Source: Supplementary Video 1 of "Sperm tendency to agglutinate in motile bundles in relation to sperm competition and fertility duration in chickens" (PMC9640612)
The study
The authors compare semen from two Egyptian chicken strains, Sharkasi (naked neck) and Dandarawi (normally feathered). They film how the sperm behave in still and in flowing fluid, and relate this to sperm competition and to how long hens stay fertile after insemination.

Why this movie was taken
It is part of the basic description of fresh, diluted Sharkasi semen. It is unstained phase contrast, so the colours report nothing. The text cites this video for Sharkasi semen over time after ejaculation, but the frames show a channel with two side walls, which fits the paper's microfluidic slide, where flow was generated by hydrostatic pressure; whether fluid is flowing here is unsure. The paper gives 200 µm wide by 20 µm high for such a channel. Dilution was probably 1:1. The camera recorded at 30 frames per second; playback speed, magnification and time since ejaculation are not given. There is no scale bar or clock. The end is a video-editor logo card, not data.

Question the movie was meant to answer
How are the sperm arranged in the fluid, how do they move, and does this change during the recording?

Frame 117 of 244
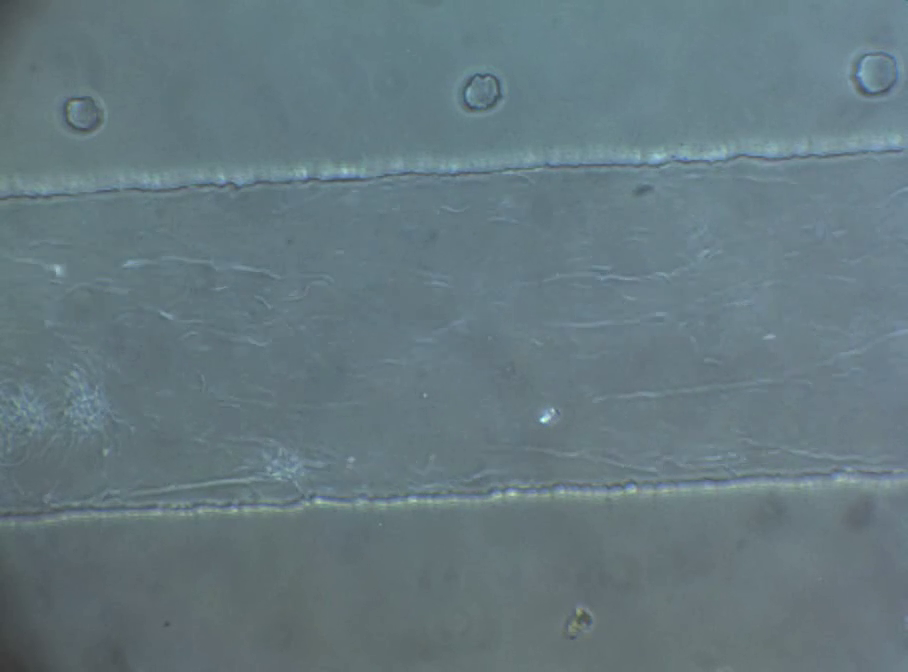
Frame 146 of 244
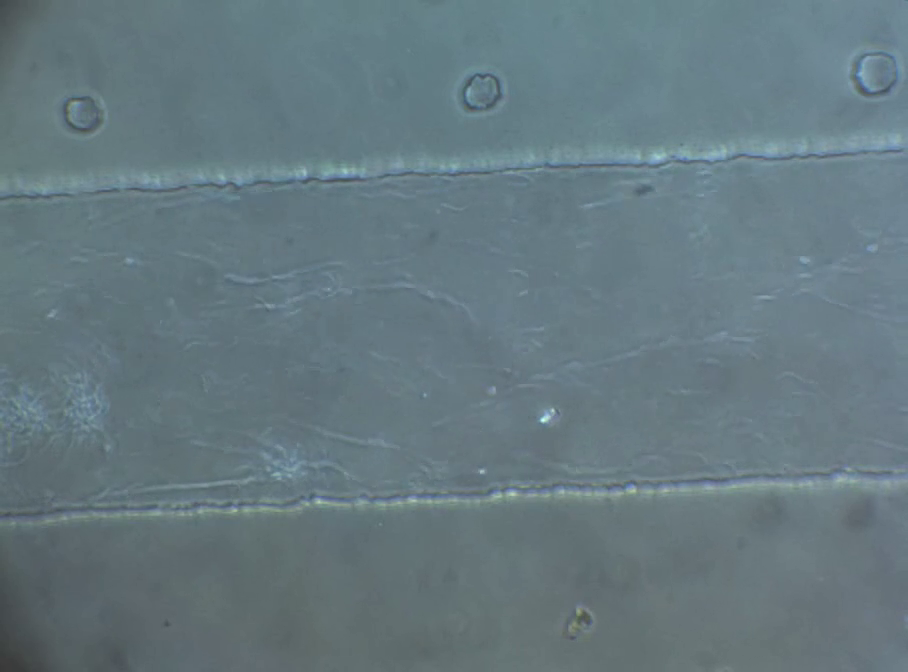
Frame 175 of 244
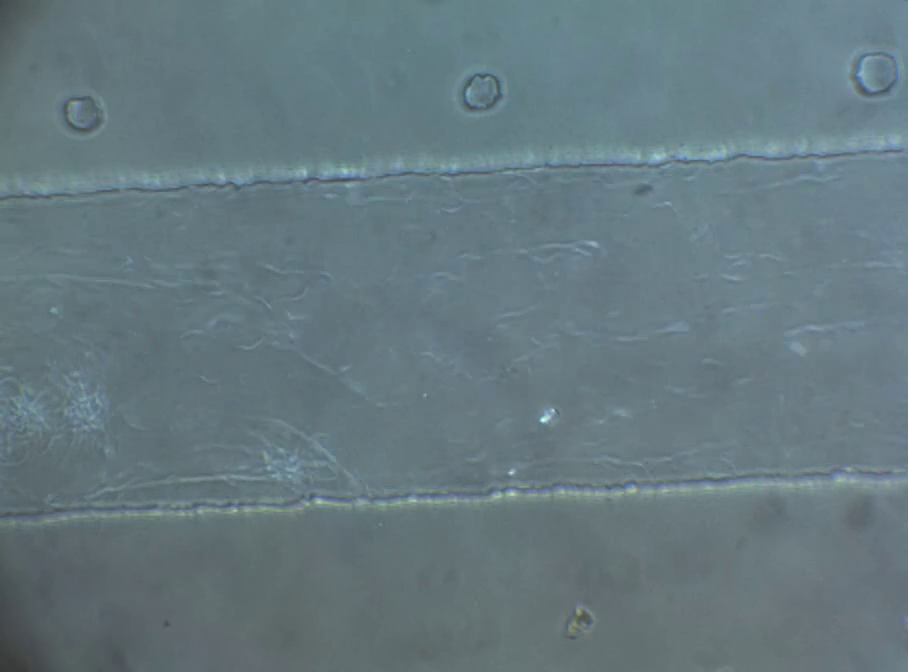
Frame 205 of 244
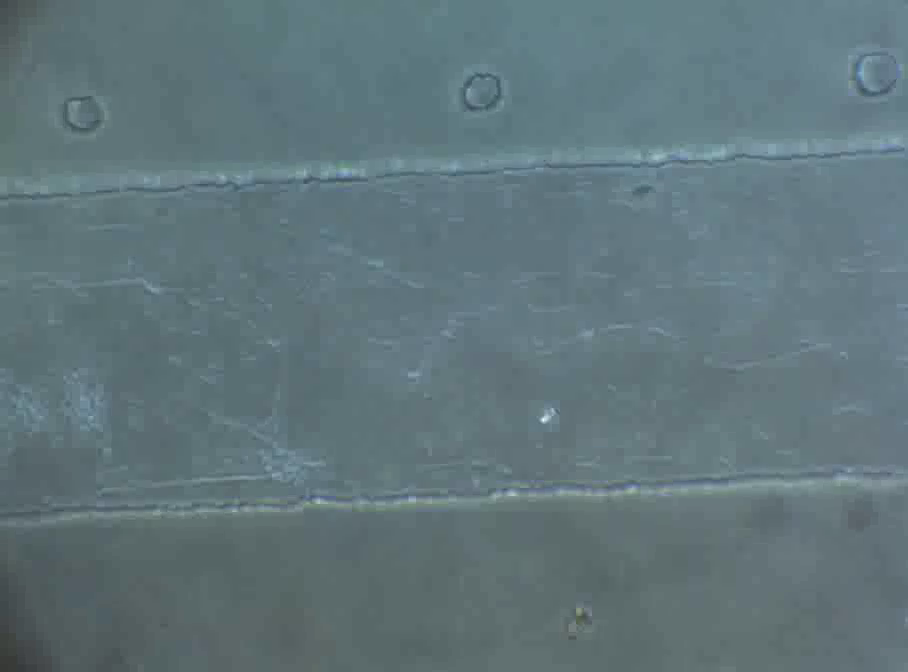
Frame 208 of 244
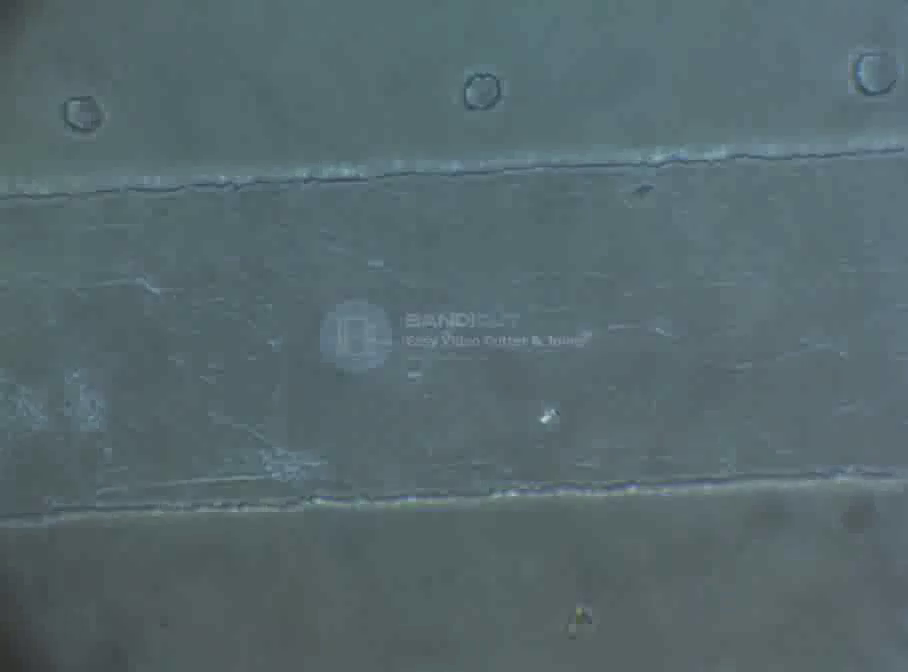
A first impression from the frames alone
A wall-side particle works upstream, then turns and drifts back. Seen: a small particle stalls near the clump, gains about 110 µm upstream by about frame 168 (200 µm channel assumed), then drifts downstream, while nearby threads move downstream. Passive debris in steady flow should not do this. Established: sperm of many species turn upstream near walls, where fluid is slow. Inference: an unresolved sperm tows the particle or the spot is part of a sperm, and the late reversal marks turning, weakening or release. A local recirculating eddy beside the clump is an alternative, though the long run up the wall makes it less likely. Net travel is uneven, which could help separate towing from an eddy.

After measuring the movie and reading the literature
A bright speck moves upstream along a wall
In a channel of flowing rooster semen, one bright speck drifts down to a sperm clump, climbs about a tenth of a millimetre against the current close to the side wall, and drifts back; a swimming sperm or bundle joined to the speck is the likeliest cause, but no such link was seen.

The deciding tests (beads, killed sperm, higher magnification) do not exist here, and no passive speck was available beside the wall. What follows is one event in one movie.

In this channel threads and specks stream leftward. One bright speck drifts down to a stuck sperm clump by frame 113, works back upstream beside the lower wall until frame 168, then drifts downstream. With a 200 µm channel the gain is about 115 µm. It is one object: blurred at frames 126-130, but visible in each, with a continuous kymograph streak. No splice or frozen frame falls in the interval. Of four specks tracked, only this one climbed; the other three, all far from the wall, never moved upstream.

The climb is uneven: 5.4 px/frame at about 5 µm from the wall, then 2.3 at about 11 µm. Image motion near the wall is mostly downstream or still, and shuffled frames do not reproduce this. Plain drift in the main flow does not explain the path.

The likeliest reading is swimming: the speck belongs to, or is stuck to, a motile sperm or short bundle following the wall upstream. A thread front advanced along the same stretch at frames 105-125. Attachment is not shown: a thread tip touches the speck at frames 142-144, but averaged images show no clear tail and its sideways motion has no distinct beat. Other results also count against it. The fast leg, about 102 µm/s if playback is real time, exceeds published speeds for this strain, though the whole climb, about 63 µm/s, does not much. A short upstream run at frames 83-87 happened 35-43 µm from the wall. The strip beside the speck was almost still on the fast leg.

The main rival is a passive speck moved by a sperm-driven counter-current or by bundles pushing it. Its path is a loop, as that predicts. Downstream streaks in the same strip later in the climb weaken this, but threads are not fluid tracers. A simple viscous eddy is unlikely; that is inference. The reversal has no established cause.

The Dandarawi channel movie shows no such excursion, but its flow is faster, so it is a weak control. The other opened movies give no comparable view.

The source says bundles move with or against flow along walls. A companion paper quantifies upstream swimming and wall sticking in the same strain and channel size. Neither, in the passages read, describes a carried speck. This is an individual case of known behaviour, with an untested possibility of cargo.

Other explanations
1. Passive speck carried by a sperm-driven local counter-current or pushed by passing bundles, about 30%. For: the path is a loop (down at about 25 µm from the wall, up at 5-11 µm); the 3-17 px strip had median 0 at f122-142 with 12% of matches upstream; a thread front went up the same stretch shortly before; a wall spot at f1-32 also shifted upstream, x about 515 to 552 (identity with this speck not established). Against: streaks in the same strip and x-range went downstream at f142-168. Threads are not fluid tracers, so this does not exclude it.
2. Elastic recoil or reeling of a thread tethered to the speck, about 8%. For: the drop at f121-122 and the uneven advance. Against: no persistent tether seen over 55 frames.
3. Purely passive eddy beside the clump, about 3%. Against: about 115 µm long and up to half of mid-channel speed, where a viscous eddy in a 20 µm deep channel should be short and weak (established knowledge; not modelled).
4. Two specks joined across f125-131, about 3%. Against: visible patches in each frame. Before f85 identity is less secure: two spots are present near f52-66.
5. Compression, splice or drift artefact, below 1%.

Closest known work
PMC9338266 (opened by keyword) is nearest: same group, strain and 200 x 20 µm hydrostatic channel. Same: positive rheotaxis (52.3% lone, 85.2% bundles), approach and sticking to side walls, sticking to stationary debris, and a discussion of Forman's model of weakening sperm retreating. Left as new: only one individual path, a bright speck going up the wall and drifting back.
PMC9640612 (opened): the source; a qualitative version of the same.
PMC4031982, PMC4804285 (abstracts only): mammalian sperm rheotaxis; no carried speck in the abstracts.
PMC4876399 (abstract only): bull sperm follow corners and walls.
PMC9135748 (abstract only): oscillating upstream path of an artificial droplet; a resemblance, not a test.
PMC10004597 (abstract only): theory of beads driven by algal flagella.

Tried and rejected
A track reaching back to f1 was rejected: before f23 it jumps to another spot, and two specks pass each other near f52-66. The first backward track locked onto the clump edge before f121 and was replaced by the blob-path track (a check against). The lag-2 displacement map hit its search limit at -11 px/frame; its 24-27% upstream fraction near the wall was replaced by the lag-1 result with shuffled control, 8-9% (a check against). Sideways oscillation gave only broad low-frequency power (1.2-1.8 Hz; 4.1 Hz at 10%), not distinct from wandering. Spot-centred averaging found no clear tail or tether.

